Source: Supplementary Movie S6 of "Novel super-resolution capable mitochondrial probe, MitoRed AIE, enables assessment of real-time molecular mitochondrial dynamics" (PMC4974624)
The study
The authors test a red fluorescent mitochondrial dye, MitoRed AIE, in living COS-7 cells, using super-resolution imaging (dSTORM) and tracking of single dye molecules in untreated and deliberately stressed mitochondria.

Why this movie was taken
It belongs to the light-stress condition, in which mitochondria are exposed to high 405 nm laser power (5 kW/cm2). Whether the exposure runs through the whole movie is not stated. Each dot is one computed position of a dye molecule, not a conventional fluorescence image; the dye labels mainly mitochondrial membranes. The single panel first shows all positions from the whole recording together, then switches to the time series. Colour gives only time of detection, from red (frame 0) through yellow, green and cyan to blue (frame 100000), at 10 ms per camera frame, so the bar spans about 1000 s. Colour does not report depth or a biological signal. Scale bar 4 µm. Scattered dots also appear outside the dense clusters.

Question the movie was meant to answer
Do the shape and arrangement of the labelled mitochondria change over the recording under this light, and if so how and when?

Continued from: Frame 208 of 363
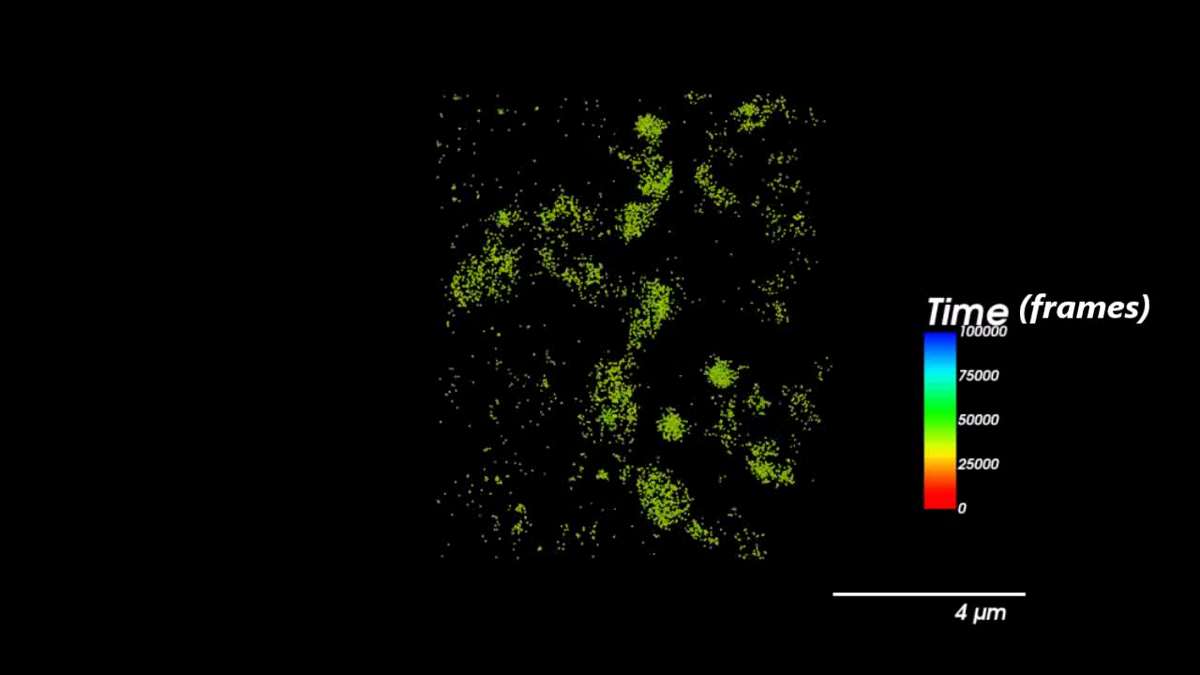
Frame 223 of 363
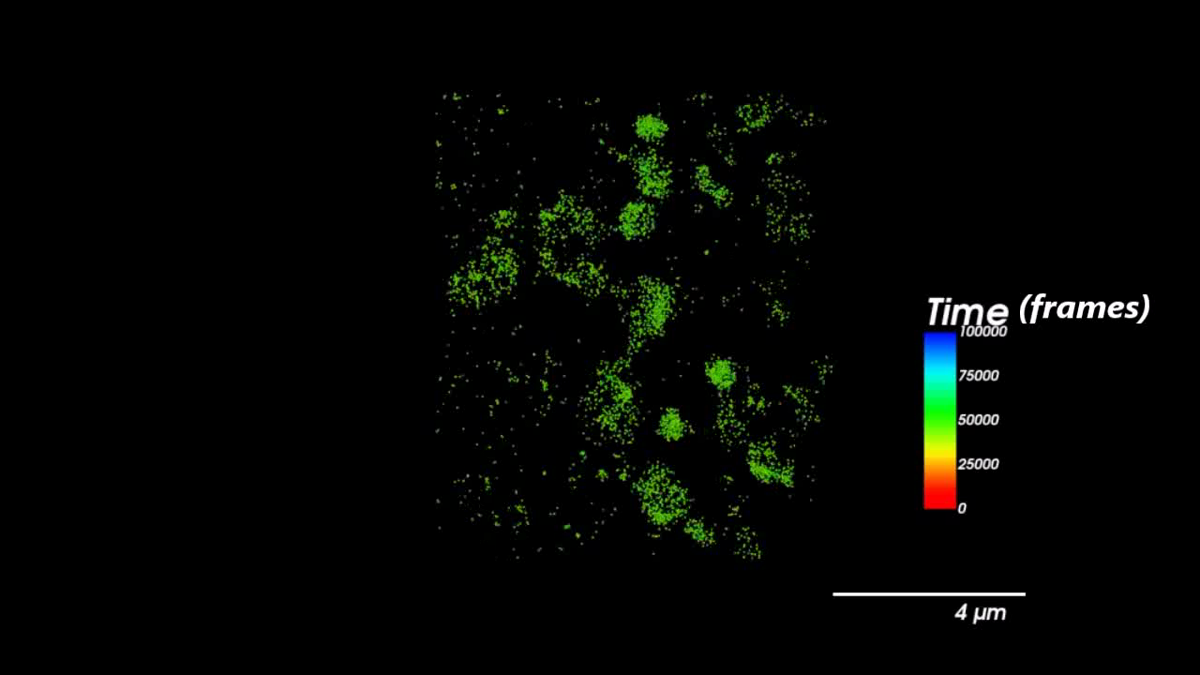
Mitochondrial membrane again rounds up in the upper central chain as sampling moves to roughly 410 to 500 s. The foot body goes from oblique to nearly circular, about 0.8 µm across, and separates from the body above; it stays round through the later part of this interval. This repeated change suggests a stretchable or transient connection, and weakens the case for the stable fusion I raised earlier. Loss of tension would let it relax quickly, whereas osmotic swelling alone would not readily explain the reversals.

The upper half of the central mitochondrion is now about 0.8 µm wide, with dense detections on its right flank and sparse ones on its left. Early matrix swelling is plausible, but its tapering tail persists, so it has not become a sphere.

In the upper left chain, the junction body and its lower partner form a curved outline around a sparse centre. In other work, mitochondria that lose membrane voltage take on ring-like outlines within minutes, most of them indented spheroids rather than true rings (PMC5762872), but two adjoining bodies could look the same here.

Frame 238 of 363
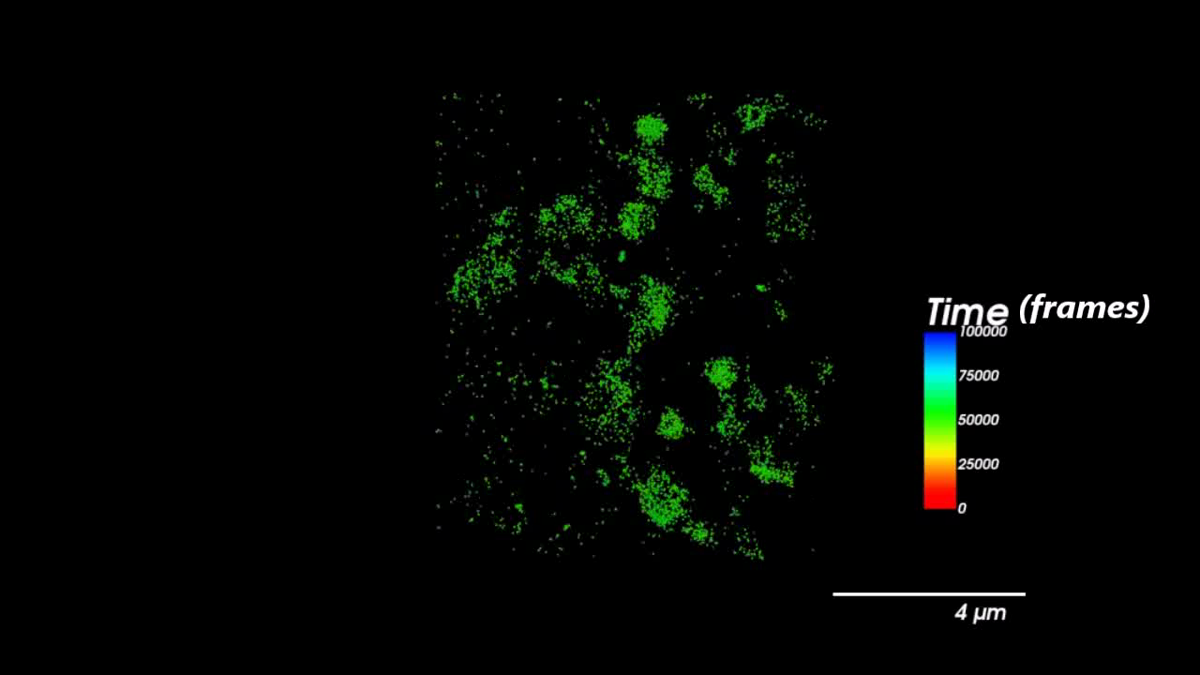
The neck between the leftmost mitochondrion and the small body above it is restored, as sampling moves to roughly 470 to 570 s. It regains about as many detections as in the first slice, after staying sparse for some 300 s, although the mitochondrion itself is not more densely sampled. A surviving thin connection that stretched and relaxed would explain this; two ends moving back into contact could too. Loss of a neck is therefore not, by itself, proof of fission here.

The lower neighbour of the central mitochondrion is sparsely sampled and ragged. Its middle stays about 0.9 µm wide while the lower fringe is too thin to measure well, so it shows no secure swelling. The central mitochondrion keeps its taper, and the chain's foot body stays round.

The upper left curved outline opens as detections fade from its left side, leaving two bodies; this weakens the ring I suggested and favours adjoining mitochondria.

Two tight specks appear outside the large bodies, one just above the central mitochondrion. They are more likely repeated detections of one or a few dye molecules than new fragments, since no parent is seen shedding them.

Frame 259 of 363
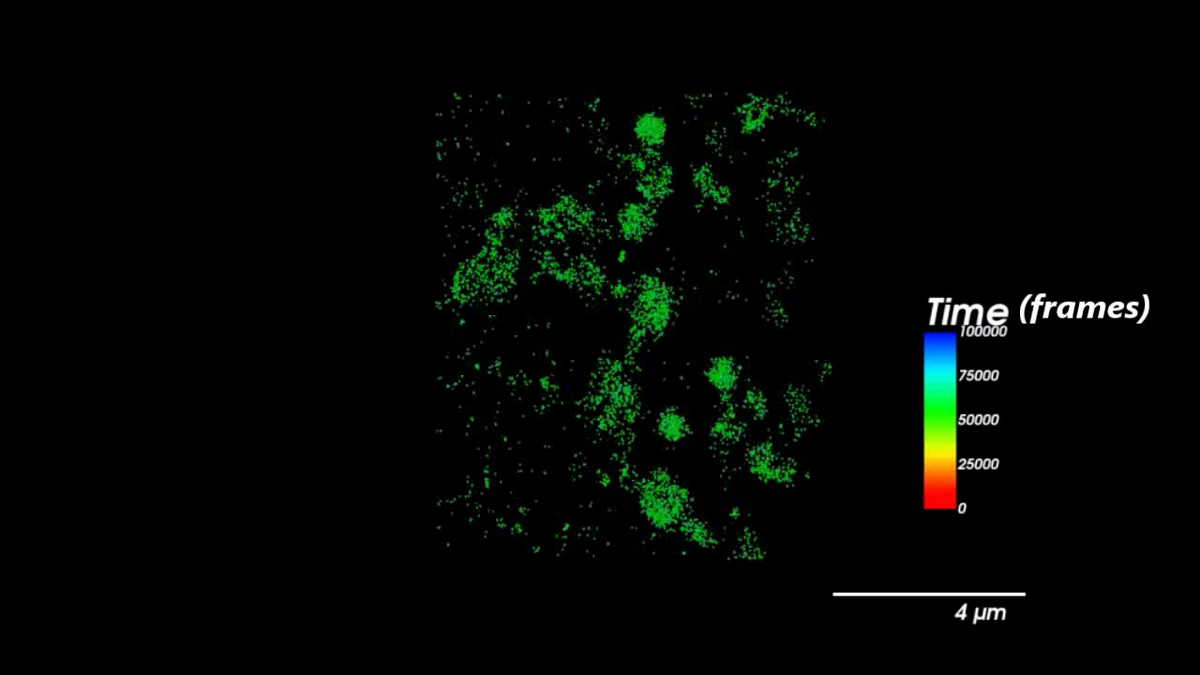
The central mitochondrion is filling out into a fuller oval, as sampling moves to roughly 545 to 630 s. Its sparse left flank gains detections, so its upper half is now evenly sampled across about 0.8 µm. Modest matrix swelling fits this, but the tapering tail remains and the width has barely grown, so membrane or dye redistribution would also explain it.

The lower neighbour's middle becomes dense again at an unchanged width of about 0.9 µm, so its ragged look was largely a matter of sparse sampling. The small compact mitochondrion beside it keeps its size of about 0.5 by 0.6 µm, which suggests that the sampling is not simply blurring every outline.

The chain's foot body stays round, although detections again bridge to the body above, suggesting a persistent or recurring contact. The isolated speck right of the central mitochondrion has disappeared, supporting a short-lived dye signal rather than a fragment, while the one above it persists.

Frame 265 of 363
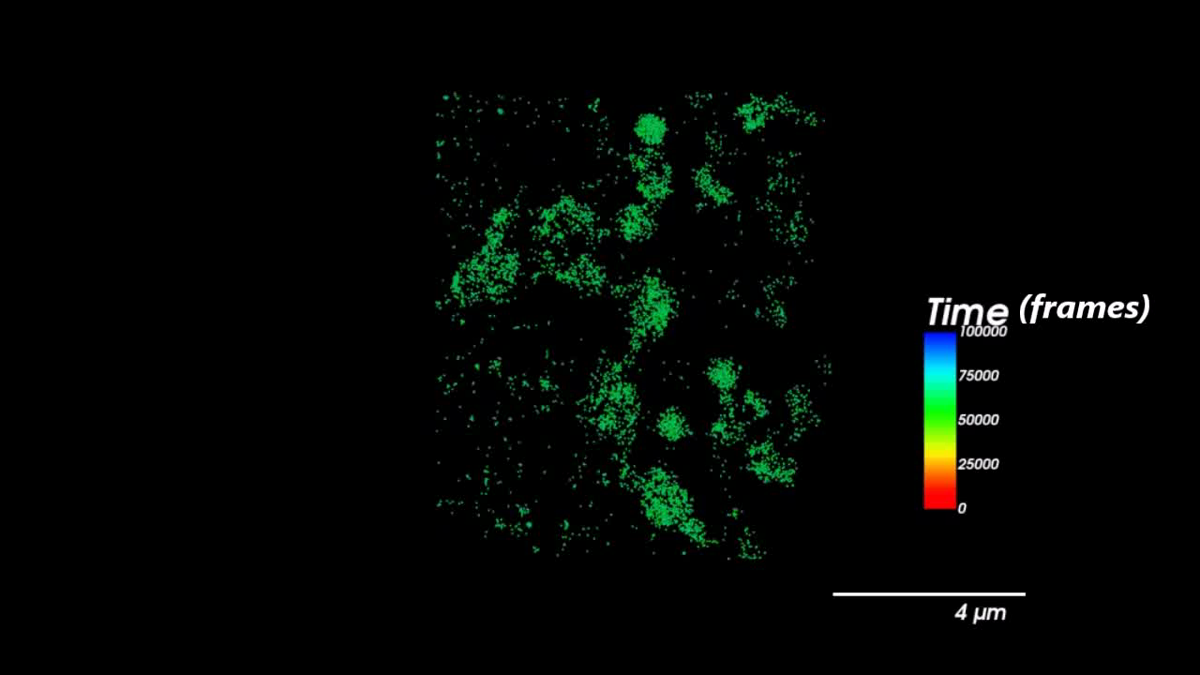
The lower neighbour of the central mitochondrion is now widening, as sampling moves to roughly 590 to 670 s. Its middle grows from about 0.85 to nearly 1 µm while its length hardly changes and the small compact mitochondrion beside it stays the same size, so a general blurring of outlines is unlikely. Water entry into the matrix or flattening of the organelle could each spread its membrane this way.

The lowest large mitochondrion has become less round. It stretches to about 0.95 by 1.4 µm, running into the small body trailing from its lower end. Pull along a surviving connection could do this; steady matrix swelling alone would not, although resampling of the margins may contribute.

The central mitochondrion holds about 0.8 µm and keeps its taper, with detections still trailing towards the lower neighbour. The leftmost mitochondrion has a more continuous neck to the small body above, so these two probably remain attached. The speck above the central mitochondrion has now gone too, further favouring a transient dye signal over a fragment.

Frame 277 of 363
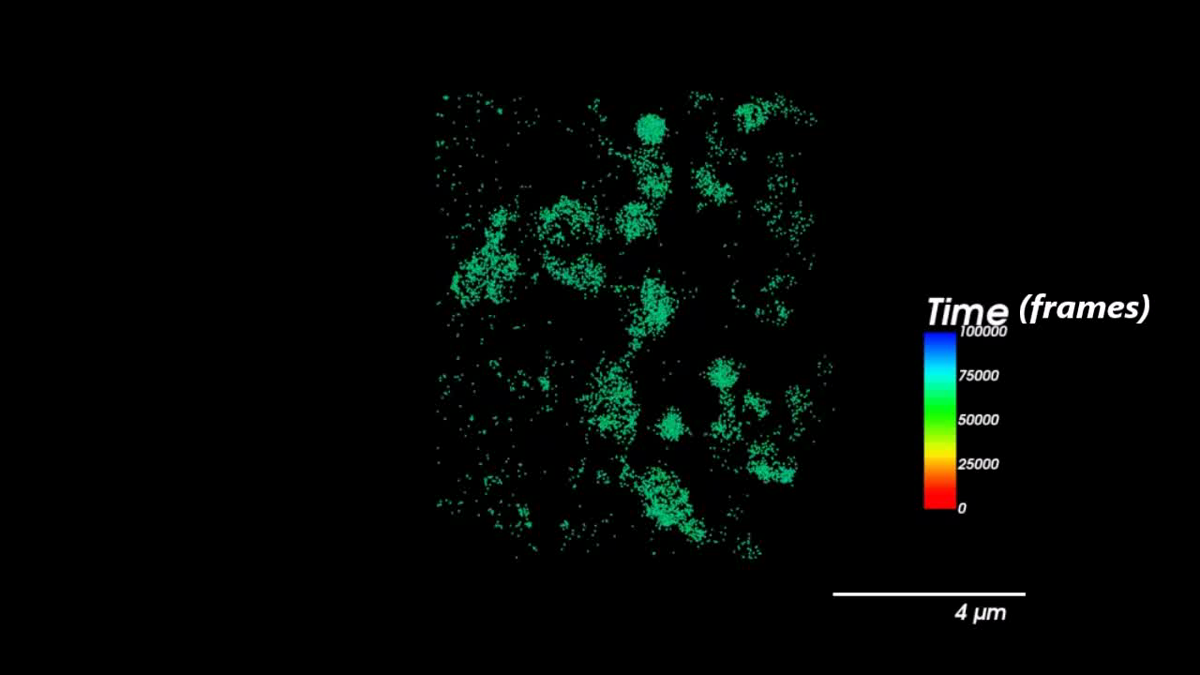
Membrane in the upper left chain is again arranging itself around a hollow, as sampling moves to roughly 670 to 700 s. The junction body sharpens into an arch about 1.4 µm across, and its lower partner into a crescent curving towards it, while their shared centre empties. The pattern builds over successive slices, so I discounted the ring too readily. Stressed tubules might curl this way, or a swelling matrix could press membrane to the periphery, but gaps between arch and crescent mean two bent neighbours remain possible. A smaller hollow, within a body about 0.6 µm across, is present in the mitochondrion at the upper right; with so few detections it is only suggestive.

The lower neighbour of the central mitochondrion continues to widen, reaching about 1 µm, as its dense patches even out. The central mitochondrion keeps its taper, and detections still trail between the two. That link has lasted across many slices, favouring a surviving thin connection over completed fission. Stress is therefore changing curvature and width locally rather than ballooning the whole network.

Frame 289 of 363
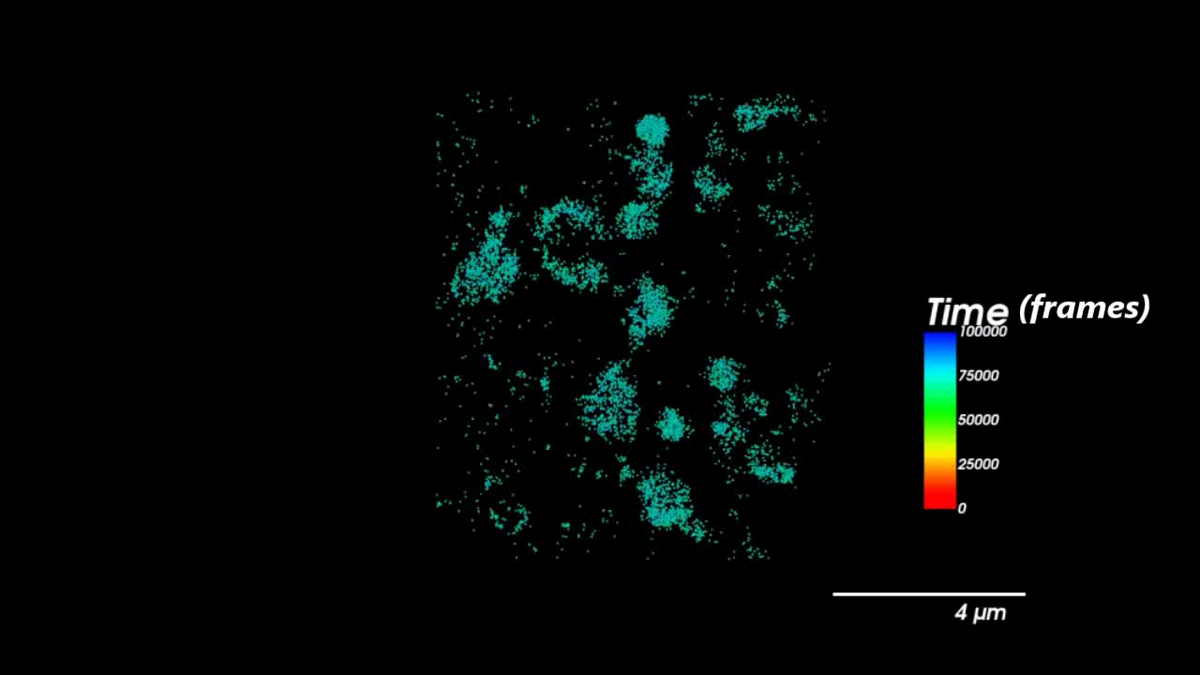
The hollow arrangement in the upper left chain is persisting and sharpening as sampling moves to roughly 715 to 770 s. Arch and crescent have become thinner bands, and the crescent's left horn now nearly meets the arch, giving an open curve about 1.5 µm across. That strengthens the case for a curled mitochondrion, or for inner membrane pressed outward by a swelling matrix, but the opening on the right still allows two bent neighbours.

Rounding advances in several others. The lower neighbour of the central mitochondrion reaches nearly 1.1 µm in width. The leftmost mitochondrion, about 1.7 µm long earlier, is down to about 1.5 µm. The lowest one rounds up again as the body trailing from it loses about a third of its detections and draws close; after its earlier stretch, this shows that its shape change is reversible rather than steady swelling.

The trail between the central mitochondrion and its lower neighbour thins late in the interval, leaving only a few detections. Retraction or fission is possible, but this link has faded and returned before. The small hollow at the upper right has filled and lengthened, so it was probably a sampling effect or a brief bend.

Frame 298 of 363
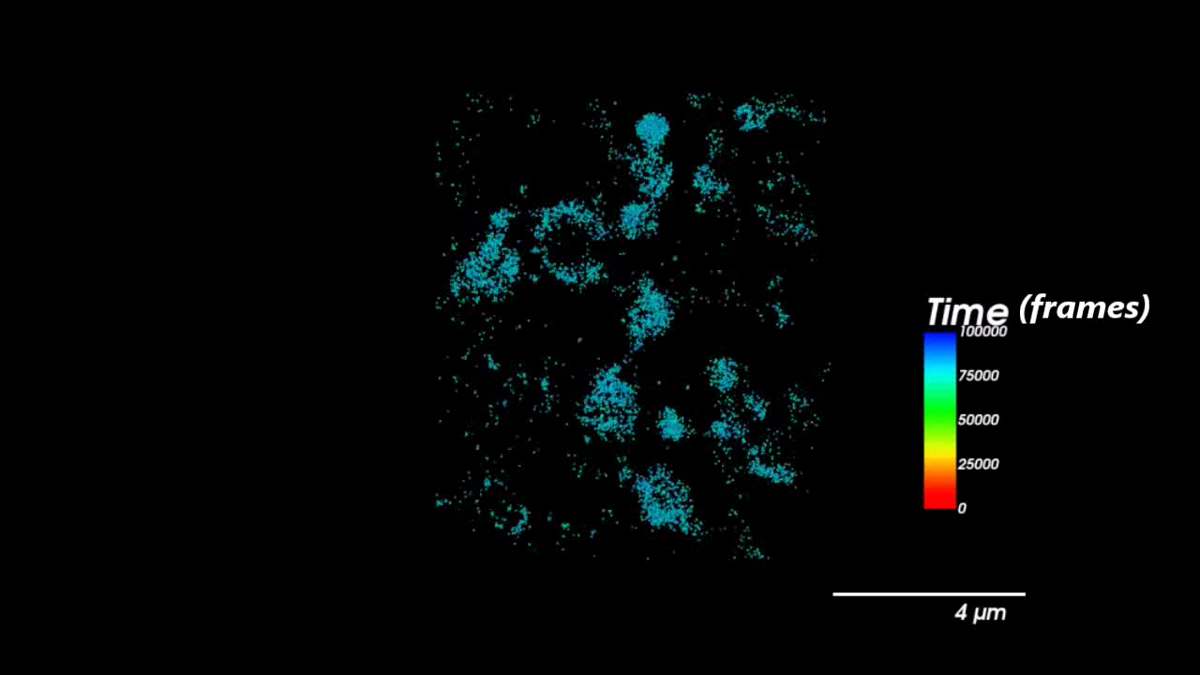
Most mitochondria keep their shape as sampling moves to roughly 750 to 850 s, and the hollow in the upper left chain persists while the detections outlining it are replaced by later ones. Its centre is now empty, and the renewal makes a chance gap in dye sampling unlikely. A thin line of detections still joins arch and crescent on the left, while the lower right stays open, so a curled mitochondrion remains possible without excluding two bent neighbours or membrane pressed outward by matrix swelling.

The small body trailing from the lowest large mitochondrion loses most of its remaining detections where it had stood apart, as the main body's lower corner extends towards it. It may be drawing into the larger body, although loss of dye or movement out of focus would look similar.

The central mitochondrion's tail and its lower neighbour's tip are a little denser again, with a few detections between them. This weakens the fission I raised last time and fits a thin surviving connection. Detections in the lower neighbour gather in its upper half at an unchanged width of about 1 µm. The small hollow at the upper right reappears, so a recurrent bend remains possible. General ballooning is still absent.

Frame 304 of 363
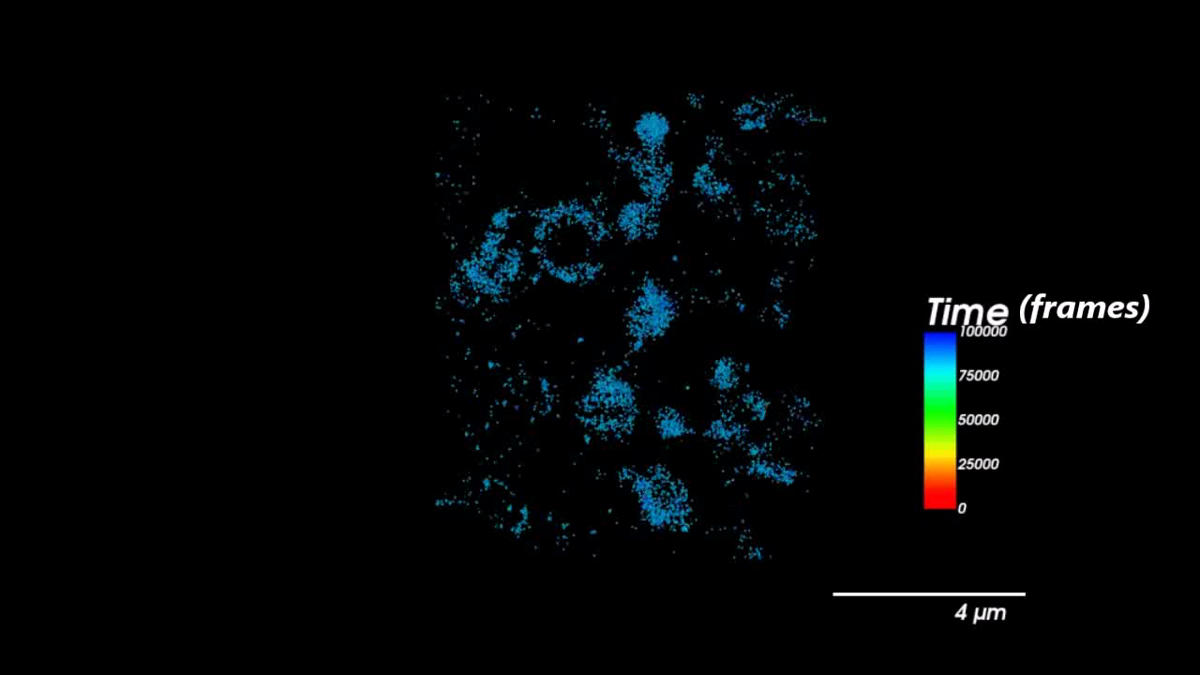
The leftmost mitochondrion is shortening and developing a hollow, as sampling moves to roughly 810 to 900 s. Its outer lower left end loses about half its detections, and its length falls from about 1.5 to 1.3 µm while its width stays near 1.1 µm. Inside it, detections thin in the upper interior but persist along the neck side, base and opposite flank, giving a hook-like outline. Membrane is probably retracting from the end and folding or gathering inwards. Cells whose mitochondria lose their voltage show similar shortening into indented spheroids without fission (PMC5762872), but voltage is not reported here. An earlier empty patch refilled, so the hollow must last before chance sampling can be dismissed.

The lower neighbour of the central mitochondrion also shortens, to about 1.3 µm at a width near 1.1 µm. The small body trailing from the lowest large mitochondrion has now vanished, through retraction, dye loss or movement out of focus.

The adjoining curved structure keeps its clear centre and right-hand opening. The central mitochondrion retains its tail, with a few detections beyond it. Late remodelling therefore looks more like long mitochondria contracting than uniform swelling.

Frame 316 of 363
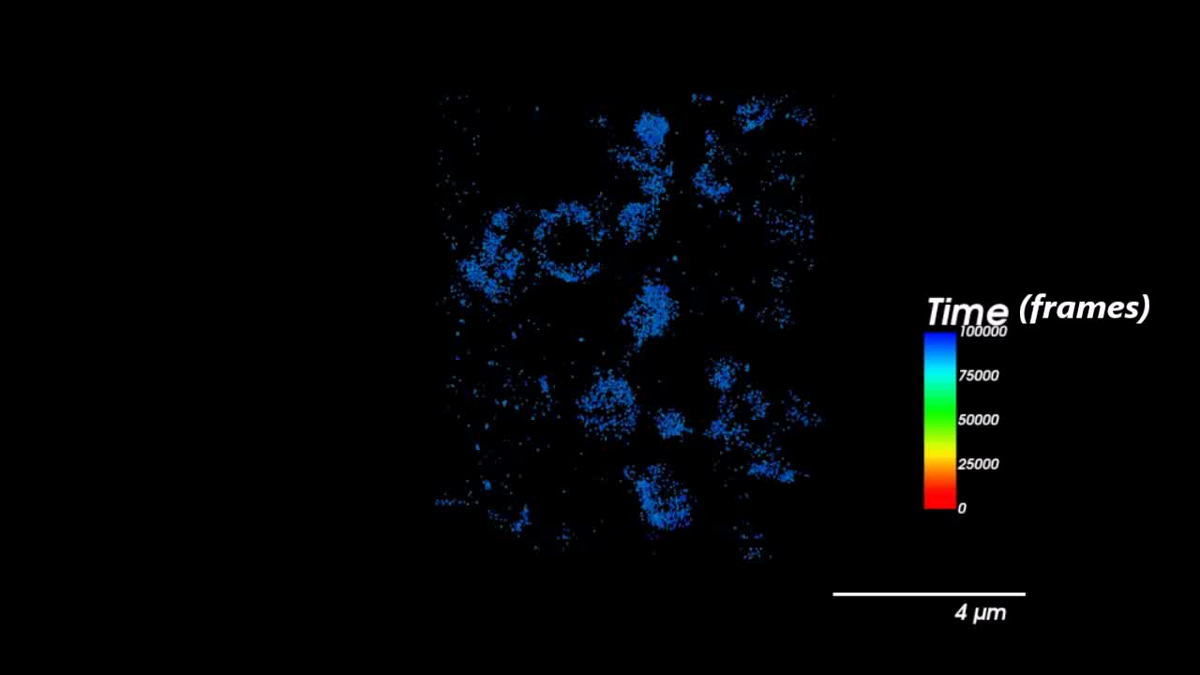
Retraction of the leftmost mitochondrion's outer end completes, and a hollow appears in the lowest large mitochondrion, as sampling moves to roughly 885 to 950 s. The leftmost body's lower left end empties almost entirely, leaving a rounder mitochondrion about 1.1 by 1.3 µm. It keeps its hook as later detections replace earlier ones, which strengthens the case for a real membrane arrangement there. In the lowest mitochondrion, the upper right interior empties while the left flank and base stay dense, turning an oval into a hook. Because its outline does not grow, the tubule may be curling or indenting rather than simply swelling, although uneven dye sampling remains possible in so recent a gap.

The neighbouring arch and crescent keep their clear centre and open right side, but a gap has also opened between them on the left, which favours two bent mitochondria over one curled one.

The lower neighbour of the central mitochondrion is now almost circular, about 1.1 to 1.2 µm across, with the band seen earlier partly filled. The trail linking it to the central mitochondrion loses half its detections. The central one retains its taper, so the state of the connection is unresolved.

